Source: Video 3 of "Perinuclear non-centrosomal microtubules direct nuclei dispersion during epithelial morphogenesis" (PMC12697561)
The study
The authors image living Drosophila embryos before and during germband extension, when epithelial cells change shape and intercalate to lengthen the tissue. They reduce microtubule-binding proteins by shRNA and ask how microtubule networks and the position of nuclei depend on them.

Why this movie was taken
It compares a control embryo (left, "control") with an embryo expressing shRNA against CLASP, a protein that binds microtubule plus ends (right, "CLASP"). Both express Jupiter:GFP, which labels microtubules, shown in grey; nuclei, centrosomes and cell outlines have no marker of their own here. Each frame is a maximum-intensity projection of a confocal stack, so depth is lost. Frames are 15 s apart. The printed clock runs from -20:00 to 25:00; it is labelled "s", but the frame interval shows it is minutes:seconds. Zero is presumably the onset of germband extension. Scale bar 10 µm.

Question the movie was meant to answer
Does reducing CLASP alter the amount, arrangement or location of microtubules in these cells over time, compared with the control?

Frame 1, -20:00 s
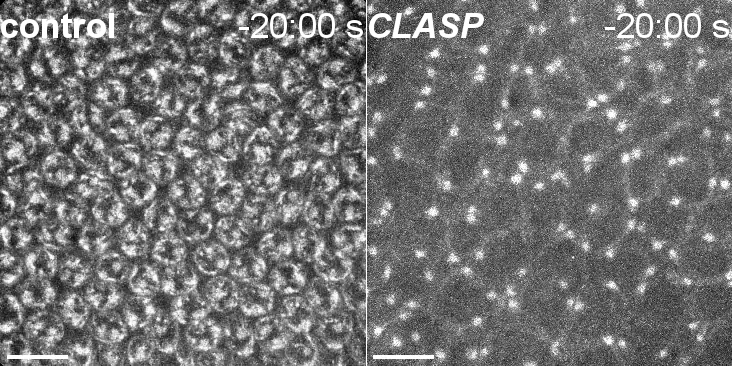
These are epithelial cells of the early Drosophila embryo, 20 minutes before the presumed onset of germband extension, when they will exchange neighbours to lengthen the tissue. In cycle 14, each nucleus's apical centrosome pair is known to form a basket of microtubules that extends basally around it (PMC6162459). CLASP binds growing plus ends and favours rescue and stability, so its depletion tests whether this network needs plus-end support.

The control cells have only just built a ring-like network. A longer recording of this same embryo shows bright asters, about two per cell and without rings, ten minutes earlier, and rings appearing from about five minutes ago. Each arc or ring of Jupiter:GFP, 5–6 µm across, still holds one to three bright patches, probably centrosomal microtubules, beside small dark gaps where the nucleus may show through. The CLASP-depleted cells lack these baskets. Jupiter is concentrated in compact puncta, probably centrosomes with short microtubules or Jupiter itself, with little polymer beyond. Some puncta sit close together, but no more often than random scattering would give.

The depleted field holds about 100 puncta, little more than half the roughly 180 bright patches in the same control area. Faint outlines also enclose areas wider than the control rings. Cells may therefore be fewer and larger, perhaps after earlier mitotic failure, since fly CLASP also serves the spindle. The defect precedes extension and may not be purely an interphase effect.

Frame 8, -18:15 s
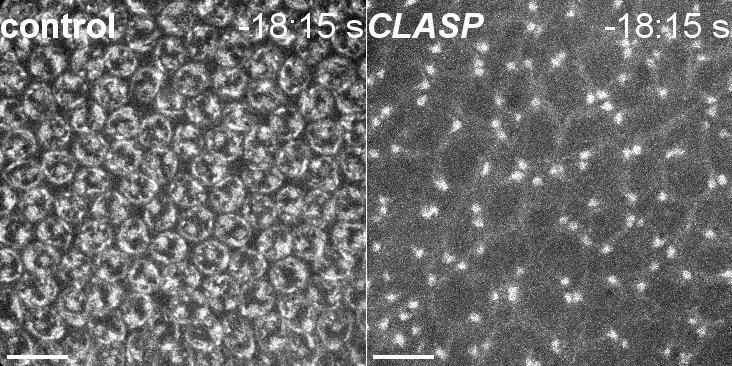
The control cells move microtubules out of bright central patches and into rims around each presumed nucleus. Thick, broken arcs give way over about 100 s to thinner, more complete rings with clearer gaps between neighbours. Meanwhile the strongest patches inside the rings become fewer and dimmer, although average signal falls only slightly. This fits microtubules leaving apical centrosomes to spread around the nucleus, but no centrosome marker confirms it, and a small shift of nuclei within the projected depth could add to the look. Smaller patches change from frame to frame, as expected if individual microtubules turn over while the basket persists.

The CLASP-depleted cells build no comparable network. Most Jupiter puncta barely move, hold their brightness and extend no obvious asters, so this is a sustained defect rather than a momentary loss of polymer, and their steady signal argues that the dimming of the control patches is not just bleaching.

The faint outlines now more clearly frame rounded dark areas, the larger ones about 7–8 µm wide, often with puncta at their edges. I earlier suggested cell borders, but these could equally be enlarged nuclei rimmed by Jupiter-containing cytoplasm or sparse microtubules, so cell size remains uncertain.

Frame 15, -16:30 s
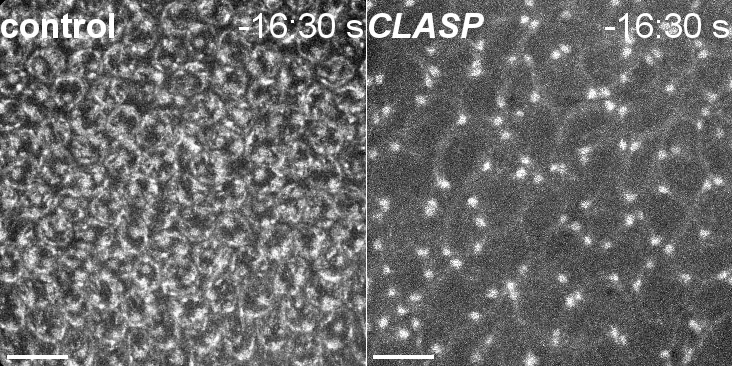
The control cells keep draining their bright central patches, and the perinuclear baskets lose their clean ring form. Over about 100 s, closed rings give way to broken arcs and small patches, and Jupiter signal fills the gaps between neighbours. The contrast of the network falls by roughly a tenth while its average brightness hardly changes, so the protein is being spread out rather than removed. The change builds gradually and unevenly: some rings persist toward one edge of the tissue while those in the middle and beyond are hard to trace. Microtubules released from centrosomes and nuclear surface into the surrounding cytoplasm would produce this. A graded shift of nuclei, or of the curved tissue, relative to the imaged depth could add to it. The rounding into complete rings I described earlier was transient, so it was not steady maturation of the basket.

The CLASP-depleted cells show no matching reorganisation. Their puncta keep nearly the same positions and brightness, and the faint curved rims persist between them without thickening into baskets. The presumed centrosomes therefore remain in place but still support little extended polymer.

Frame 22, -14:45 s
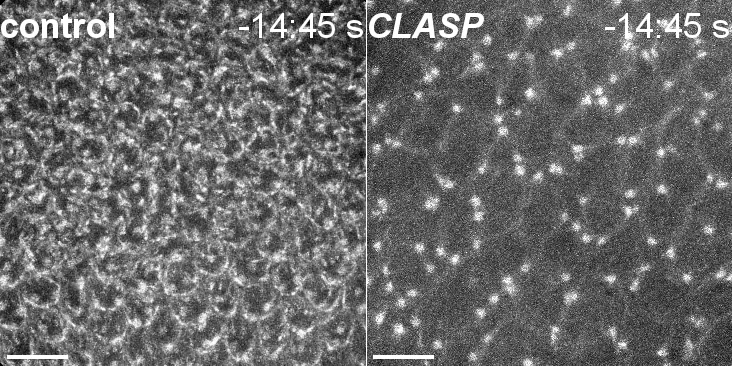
The control cells continue to shift Jupiter from compact central patches into rims and a fine mesh. Over about 100 s, the rows at one edge of the tissue re-form thin, nearly continuous rims about 6 µm across, many abutting their neighbours, with only small patches inside. The strongest patches are now little more than half as numerous as at the start, although mean brightness has changed little. These rims emerge gradually, while cells further in keep a dense mesh of short arcs. Microtubules may be leaving centrosomes for nuclei or the cell periphery, but in a projection of a curved epithelium a graded change in depth could give part of the pattern. The return of rims argues against the loss of ring form I described earlier being a lasting dispersal.

The CLASP-depleted cells still build no baskets. Their puncta shift only slightly and do not dim as the control patches do. Several faint rounded rims fade, leaving thinner, straighter lines, some meeting puncta. These could be cell borders or sparse microtubule bundles; their changing shape makes fixed nuclear outlines a less satisfying explanation, though the weak signal cannot settle it.

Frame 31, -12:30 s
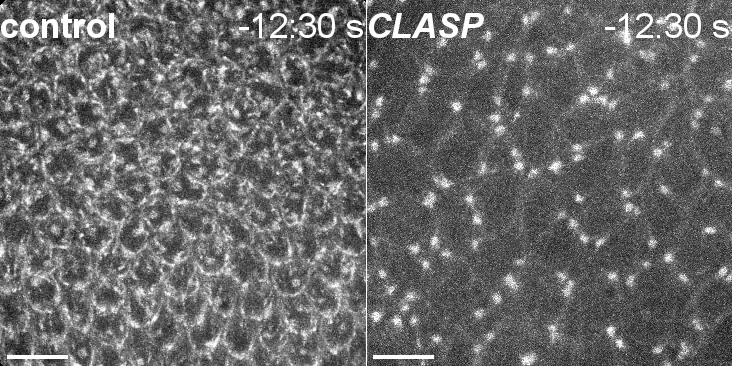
The control cells extend the ring-like microtubule arrangement from the edge rows into the middle of the tissue. Over about 135 s, cells that held a mesh of short arcs gradually gain clearer dark centres bounded by Jupiter-rich rims. Many rims enclose one or a few small patches. This fits a basket projected along its axis, with its sides forming the rim and microtubules near an apical centrosome forming the inner patch, though no centrosome marker confirms it. The spread from one side could be a developmental gradient. A curved epithelium shifting through the imaged depth would produce the same sweep, so it does not show that polymer increased.

The CLASP-depleted cells take no part in this change. Their puncta drift only slightly, some pairs changing spacing, and no rims form. Faint, fairly straight lines still run between puncta, which favours cell borders over nuclear outlines. Prolonged observation without recovery suggests that these presumed centrosomes cannot sustain long microtubules without normal CLASP levels, whether through poor growth or poor stability.

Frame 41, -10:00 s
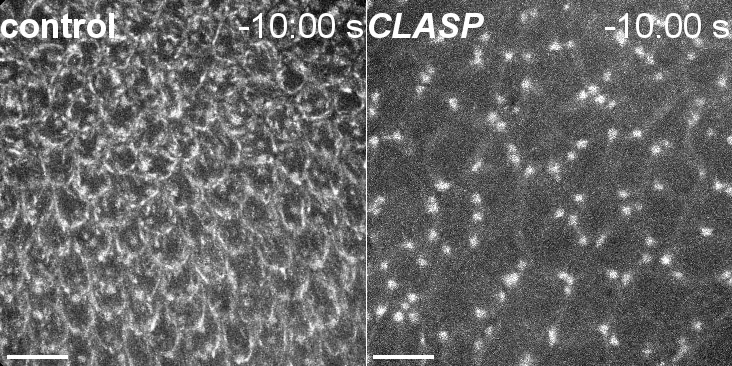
The control cells shift from round microtubule baskets to elongated, scale-like ones. Over about 150 s, closed rims toward the edge rows gradually become U-shaped, with Jupiter brightest on the same side of many neighbours and long, nearly parallel sides linking one row to the next. Such a shared polarity fits baskets being seen obliquely: the cell axes probably tilt relative to the imaging axis as the curved epithelium moves or bends, so one basket wall projects more strongly than the other. Real cell stretching, or microtubules gathering on one side of each nucleus, could look similar. Cells further in still gain clearer dark centres, while the small inner patches come and go. Polymer remains abundant throughout.

The CLASP-depleted cells show no comparable change. Their puncta drift slightly, keep most pairings and still carry no asters. Some straight lines fade while faint curved rims are again visible, so my earlier preference for cell borders over nuclear outlines was too strong.

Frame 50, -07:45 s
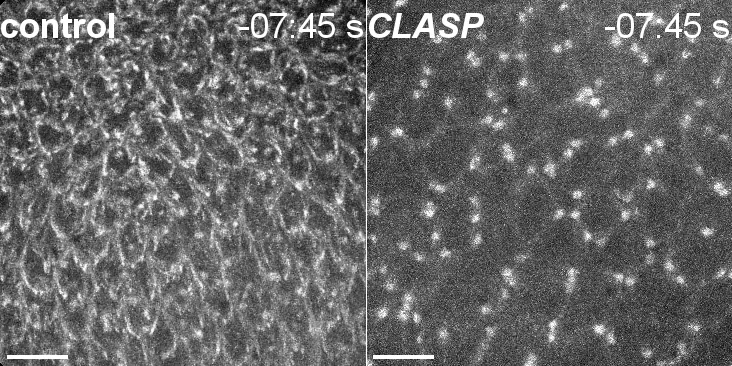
The control cells extend the oblique, scale-like arrangement from the edge rows into the middle of the tissue. Over about 135 s, rounded baskets there gradually become elongated, and long Jupiter-labelled streaks link successive rows. These streaks are not all parallel: they fan out, leaning in opposite directions on the two sides of the field. That favours a curved epithelium whose cell axes splay away from the imaging axis, exposing the sides of the baskets, over every cell gathering microtubules on one side of its nucleus. Real stretching by tissue movement could add to this. The outermost rows become hazier and their U-shaped rims less distinct, while cells furthest from them still show dark centres among short arcs, so the network is changing view or shape more clearly than amount.

The CLASP-depleted cells show only small shifts in puncta spacing, including one cluster drawing closer together. Faint lines still join some puncta, but no long arrays form, so neither tilt nor movement reveals a hidden basket here.

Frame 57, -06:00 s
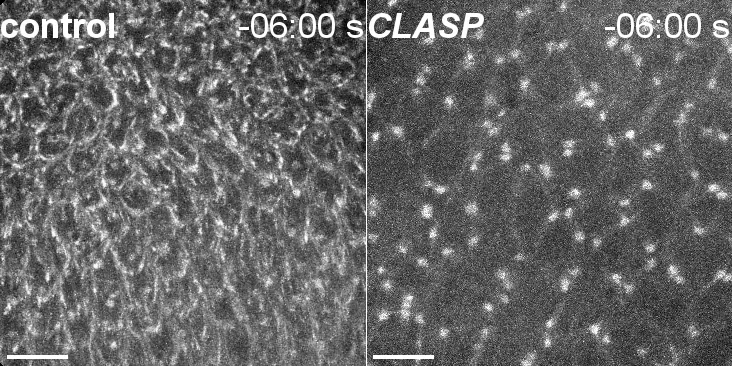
The control cells carry the same change of basket shape further across the tissue. Over about 105 s, cells in the middle and beyond, which had dark centres among short arcs, gain smoother, more continuous Jupiter rims, several of them U-shaped or nearly closed. Meanwhile the rows that became scale-like first lose distinct dark centres and show mainly long, roughly parallel streaks. Each row thus seems to pass from mesh to rim to streak, in order of its position. The cells themselves drift the opposite way, by about 1 µm toward the edge rows, so they are not simply carrying the pattern with them. A curved epithelium changing tilt or depth would produce this sequence, the streaks probably being microtubules along the cells' long axis below or beside the nuclei. Nuclei moving apically row by row could also contribute. Rims change brightness and shape between frames, but the network stays dense, so there is no sign of net loss.

The CLASP-depleted cells keep their puncta almost in place, with only a few pairs tightening or separating. Faint, sparse lines run between some puncta, but these neither thicken nor organise into baskets, so the defect persists as extension approaches.

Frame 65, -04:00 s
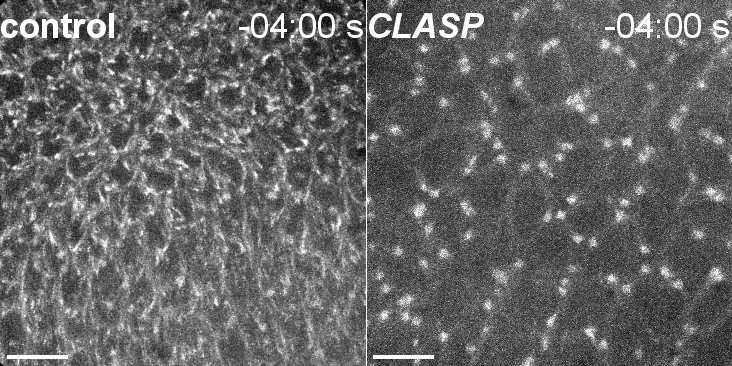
The control cells carry the basket sequence further across the tissue without losing polymer. Over two minutes, cells farthest from the edge rows gain darker, sharper centres edged by broken Jupiter arcs, while rims in the middle rows open into U-shapes and elongated sides, and the rows that turned scale-like first become a hazier field of parallel streaks. Between these zones, short bundles now run obliquely across the gaps between dark centres, so neighbouring baskets look less separate. The gradual, row-by-row order still fits a curved epithelium moving through the imaged depth, though nuclei shifting along the cell axis would add to it. Individual arcs change within 15–30 s, consistent with turnover.

The CLASP-depleted cells still build no baskets. Their puncta move only slightly, but faint lines between them become easier to trace, some bounding areas about 8–11 µm wide with puncta along the edges. This leans back toward borders of large cells, although enlarged nuclei or sparse bundles remain possible.

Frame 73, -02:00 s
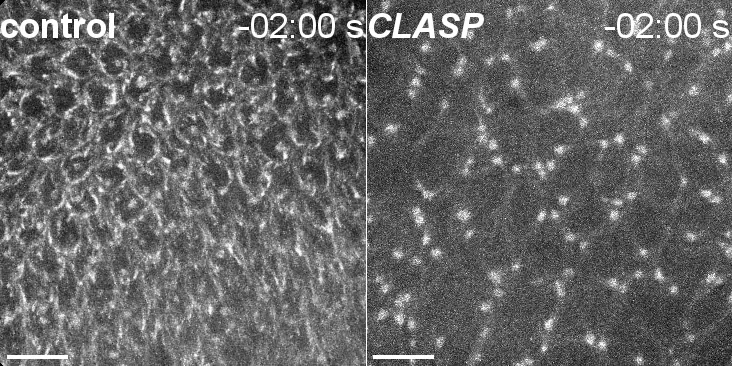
The control cells keep refining their baskets without visible polymer loss. Over two minutes, the rows farthest from the edge replace broken arcs with smoother Jupiter rims around dark, presumably nuclear, centres. In the middle rows, the oblique bundles between centres give way to distinct cups, many open on one side, with their bright closed ends facing the streaked edge rows. This shared orientation fits baskets seen obliquely, with one wall projecting more strongly. The edge rows stay hazy and streaked, but some cells next to them show clear rims, so the mesh-to-rim-to-streak sequence I described is not a uniform advance. Tissue curvature and uneven nuclear depth probably both contribute, which a projection cannot separate.

The CLASP-depleted cells remain without baskets. Most puncta shift only slightly, while one cluster spreads into an elongated group joined to a faint curved line. No aster grows from it, so this looks more like rearrangement of presumed centrosomes than recovery of the network.

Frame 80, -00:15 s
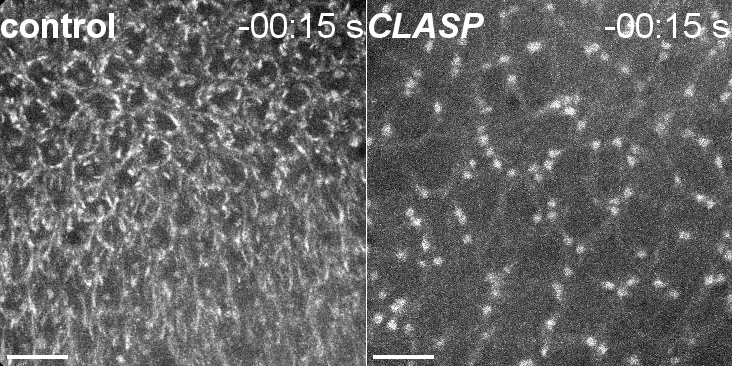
The control cells in the middle rows turn their microtubule cups into elongated sleeves and then into streaks, while the sheet slips sideways by about 1.6 µm along the edge rows. One presumed nucleus is outlined by an oblique, stretched basket with a bright closed end for about 30 s, then loses its clear outline as Jupiter bundles line up around it. This restores some support for the rim-to-streak sequence I qualified last time, although a few rims persist next to the streaks. Sleeves and streaks are probably side views of long bundles in tilted cells, and the sideways slip may change that tilt. Farther rows keep broken rims around dark centres, with no sign of net polymer loss.

The CLASP-depleted cells show no such reorganisation. Their puncta move by less than a micrometre, and several line up along faint, rounded contours. One contour about 12–13 µm across carries at least six. If these are centrosomes, that is many for one normal cell, which fits earlier mitotic failure, though neighbours sharing a border could also supply them. The whole field still holds only about 100 puncta, so there is no general excess of centrosomes.

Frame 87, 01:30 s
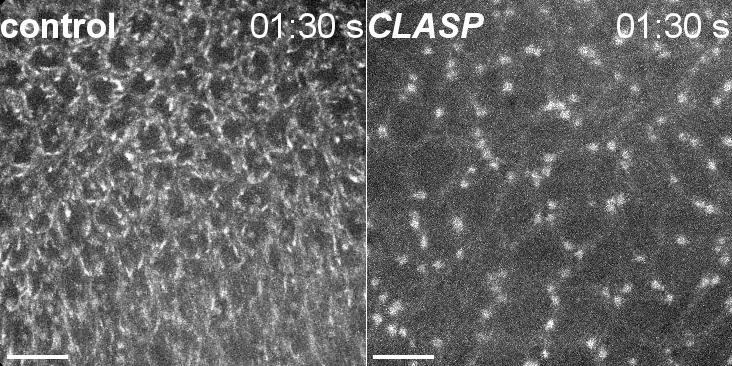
The control cells regain microtubule baskets in middle rows that had just turned to streaks, as the clock passes zero. Over 105 s, dark, presumably nuclear, centres with open or broken Jupiter rims reappear there, and the streaked zone retreats toward the edge rows. The rim-to-streak sequence I described is therefore reversible, not a one-way developmental step. The cells meanwhile shift about 1.5 µm away from the edge rows and 1 µm sideways, as a sheet that does not yet lengthen. The invaginating mesoderm is known to pull the ectoderm at right angles to the body axis at about this time (PMC11081494), and could be the cause here. Such motion or tilt probably brings nuclei and baskets back into the imaged depth, though nuclei moving along the cell axis could also contribute. One basket keeps its bright arc on the same side as it moves, while smaller patches nearby change between frames, suggesting a stable arrangement built from turning-over microtubules.

The CLASP-depleted cells neither shift in this direction nor form baskets. Most puncta move by about 1 µm or less and keep most groupings, including those along the rounded contour, so passing the presumed onset of extension has not restored a network.

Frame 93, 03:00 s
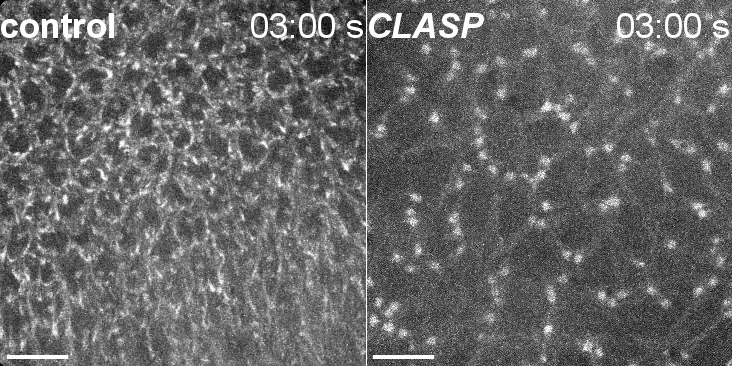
The control cells keep their baskets while the sheet moves a further 1.8 µm or so away from the edge rows, still without lengthening. Over 90 s, several middle-row cells replace scattered Jupiter patches with smooth, crescent-shaped rims around dark, presumably nuclear, centres. Two of these rims can be followed for about 30 s, longer than the smaller patches that change frame to frame, so the wall of a basket seems to outlast its individual features. Toward one side, parallel streaks reach further into the middle rows again, while rows farther from the edge keep round baskets. The retreat I described last time was therefore partial and local, which favours uneven tissue curvature or nuclear depth over a tissue-wide microtubule change.

The CLASP-depleted cells still build no baskets. Their puncta shift by only a micrometre or so, but the chain along the rounded contour is now easier to follow. Faint lines, some long and nearly straight, run between puncta without forming asters. These could be cell borders or rare surviving bundles.

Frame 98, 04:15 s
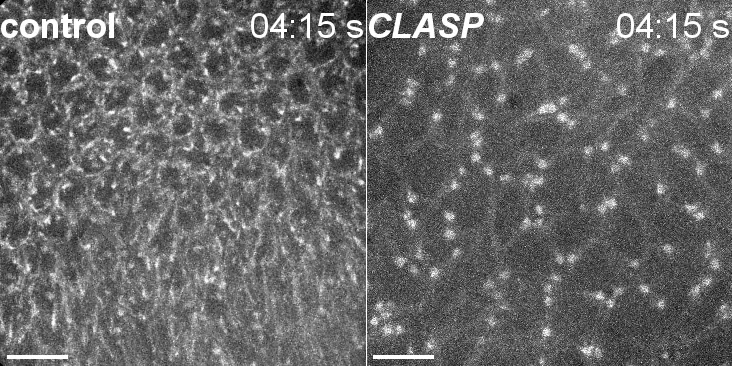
The control cells move a further 2 µm or so away from the edge rows while keeping their baskets, so the moving sheet carries the microtubule network along without dismantling it. The tissue still shows no lengthening of its own, so this is bulk movement, perhaps a pull from outside the field, rather than visible extension. One small basket can be followed throughout: its partial Jupiter rim becomes a nearly complete ring around a dark, presumably nuclear, centre. A wider neighbour keeps its bright wall toward the edge rows, so that arrangement outlasts the patches that flicker around it. Meanwhile, several cells bordering the streaked zone gradually lose their dark centres, and splayed streaks replace them. Cells thus move one way as streaks spread the same way, which suits tissue movement bringing more side-on or deeper microtubules into the projection. Nuclear movement along the cell axis could still contribute.

The CLASP-depleted cells remain without baskets. Their puncta shift by about a micrometre, and the chain along the rounded contour persists, with some members dimmer. Faint rims frame a few dark rounded areas, but no puncta grow asters, so microtubule recovery is still absent.

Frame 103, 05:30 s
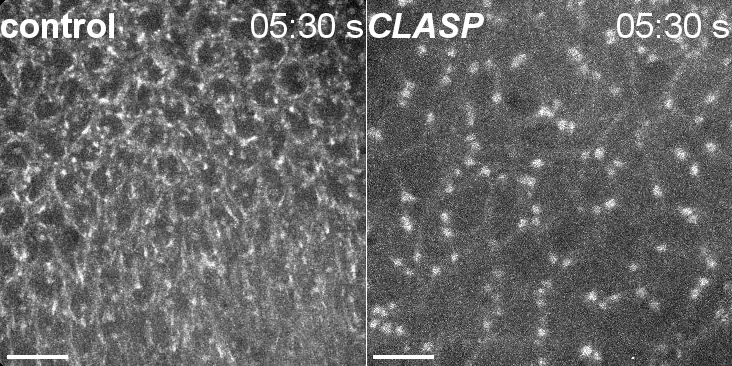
The control cells keep moving away from the edge rows, by about 2–3 µm in 75 s, and carry their baskets with them. The small basket I followed last time keeps its dark, presumably nuclear, centre, but its nearly complete Jupiter rim breaks into patches, while a neighbour builds a clear oval rim that later dims. The basket thus keeps its place around the nucleus while its wall is remodelled. At the border of the streaked zone, a few cells gain faint, rounded rims, so the spread of streaks I described has again partly reversed there. That fits tissue motion or small nuclear depth changes better than progressive network conversion.

The CLASP-depleted cells still lack baskets and asters; most of their puncta drift together by about 1 µm. Within one ring of puncta, faint lines now seem to outline two adjoining rounded areas. If these are two nuclei or cells, the many presumed centrosomes there need not belong to one, weakening my argument for mitotic failure.

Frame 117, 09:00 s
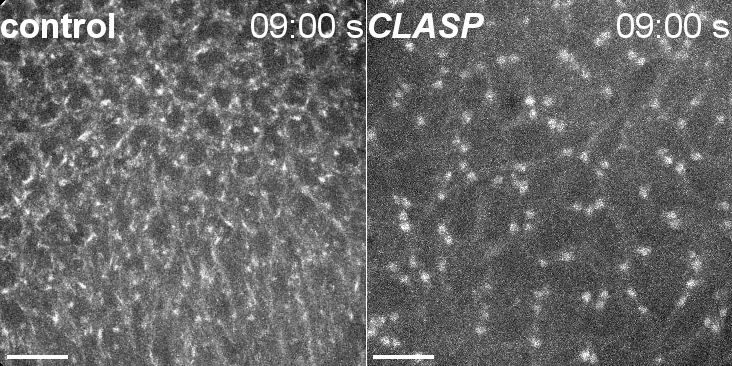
The control cells stop moving away from the edge rows and begin to flow back toward them, at about 2 µm per minute by the end of the interval. The middle rows keep dark, presumably nuclear, centres with Jupiter rims for about two minutes, while the sheet slows and halts. Over roughly the last 75 s, as it reverses, many of these centres blur and thin, splayed bundles take over, while rows farther away, and some cells at one flank, keep broken rims. The turning point explains why a basket beside the streaks and a short bright bundle seem to stay almost in place for much of this time. Cells moving back toward the streaked zone may tilt as they approach it, exposing the sides of their bundles. Nuclei changing depth or real microtubule rearrangement remain possible. Jupiter stays abundant, but its fine structure is a little less crisp.

The CLASP-depleted cells keep drifting as before, many puncta moving the same way by about 2 µm over three and a half minutes, less near one flank. This steady half-micrometre per minute is no faster than in the preceding minutes and does not reverse. Faint lines persist between puncta, but no baskets or asters form.

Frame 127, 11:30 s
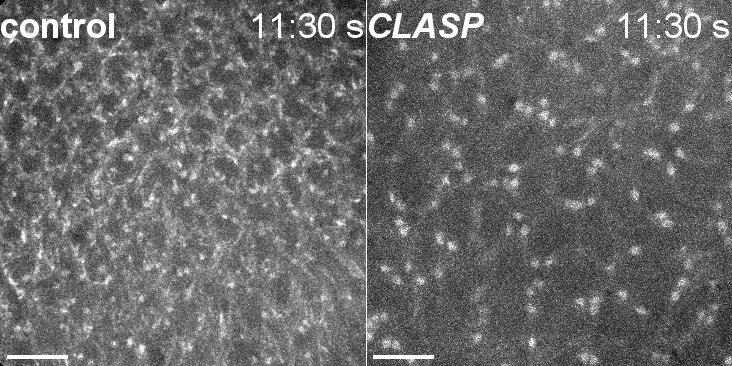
The control tissue now flows strongly toward the edge rows, by 6–7 µm in two and a half minutes, about one cell width, and begins to lengthen along those rows by roughly 1% per minute. The cells carry their microtubules with them. Followed with the flow, several dark, presumably nuclear, centres keep broken rims, some with a small Jupiter patch inside, so the baskets persist in moving cells. In the edge rows, long parallel streaks last for over a minute, then largely give way to short dots in diffuse signal, surviving mainly toward one flank. Part of this change is new cells entering the zone as earlier ones leave the field. Bundles viewed more end-on, a depth change or local shortening of long bundles could also turn streaks into dots, so I would not call this zone unchanged in polymer.

The CLASP-depleted tissue shows no such flow or lengthening. It keeps its slow drift, about 1–2 µm over the interval, less near one flank. Two neighbouring groups of puncta move closer together, and another lines up into a short curved row, but no asters or baskets grow. Slow movement thus rearranges the presumed centrosomes without any visible network recovery.

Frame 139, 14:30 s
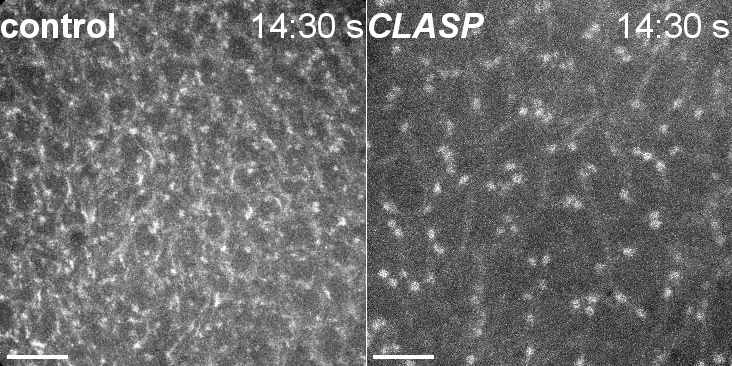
The control tissue now extends visibly: it flows about 11 µm toward the edge rows and 4 µm along them in three minutes, lengthening along the rows by 3–4% per minute while narrowing across them by about 2% per minute. This is the convergence and extension expected of the germband. The flow carries middle-row cells, still with baskets, into the zone near the edge, so the faint dark centres that appear there among Jupiter arcs and short bundles largely belong to different cells. Their arrival cannot show whether microtubules regrew in the cells that had turned to dots. Rows farther away keep dark centres, but their rims break into patches and short rods. For about two minutes, an oblique line of Jupiter some 10–15 µm long travels with the tissue while its brightness varies. It is longer than one basket and probably consists of bundles in neighbouring cells lying end to end, since single microtubules should not cross cell borders.

The CLASP-depleted tissue neither flows nor lengthens in this way, its puncta drifting by only 1–1.5 µm. The short curved row of puncta I described last time tightens into a compact cluster, while a nearby group spreads. Faint lines persist, but no asters or baskets grow, so these are regrouped presumed centrosomes, without network recovery.

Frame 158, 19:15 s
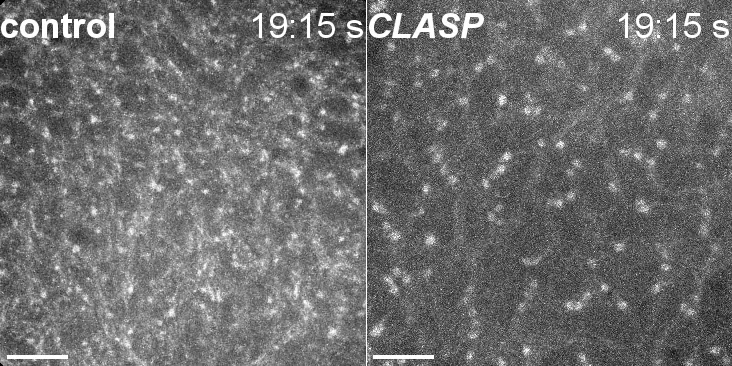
The control cells lose their clear baskets while the tissue extends at 4–5% per minute along the edge rows and narrows at a similar rate across them. It flows about 12 µm toward the edge rows and 9 µm along them, the direction gradually turning along the rows. Cells followed with the flow in the middle of the tissue keep dark, presumably nuclear, centres and broken rims until about 16:00, then blur into fine mesh, so the change occurs within cells and is not only one set replacing another. By 19:15 compact dots stand out in diffuse signal, while dark centres survive mainly in the farther rows and at the flanks. Nuclei leaving the projected depth, or tilting cells, could leave end-on bundles or centrosomes as dots; real shortening of bundles is also possible. Jupiter stays abundant, so this is not bulk loss of the label.

The CLASP-depleted tissue shows no extension and builds no baskets. The cluster that had tightened loosens again into a short row. The neighbouring group that had spread gathers into a compact pair by about 16:00, holds for well over a minute, then opens between 18:15 and 19:15 into an oblique row 5–6 µm long. Clusters are therefore not permanently fused. Faint lines persist without growing into asters.

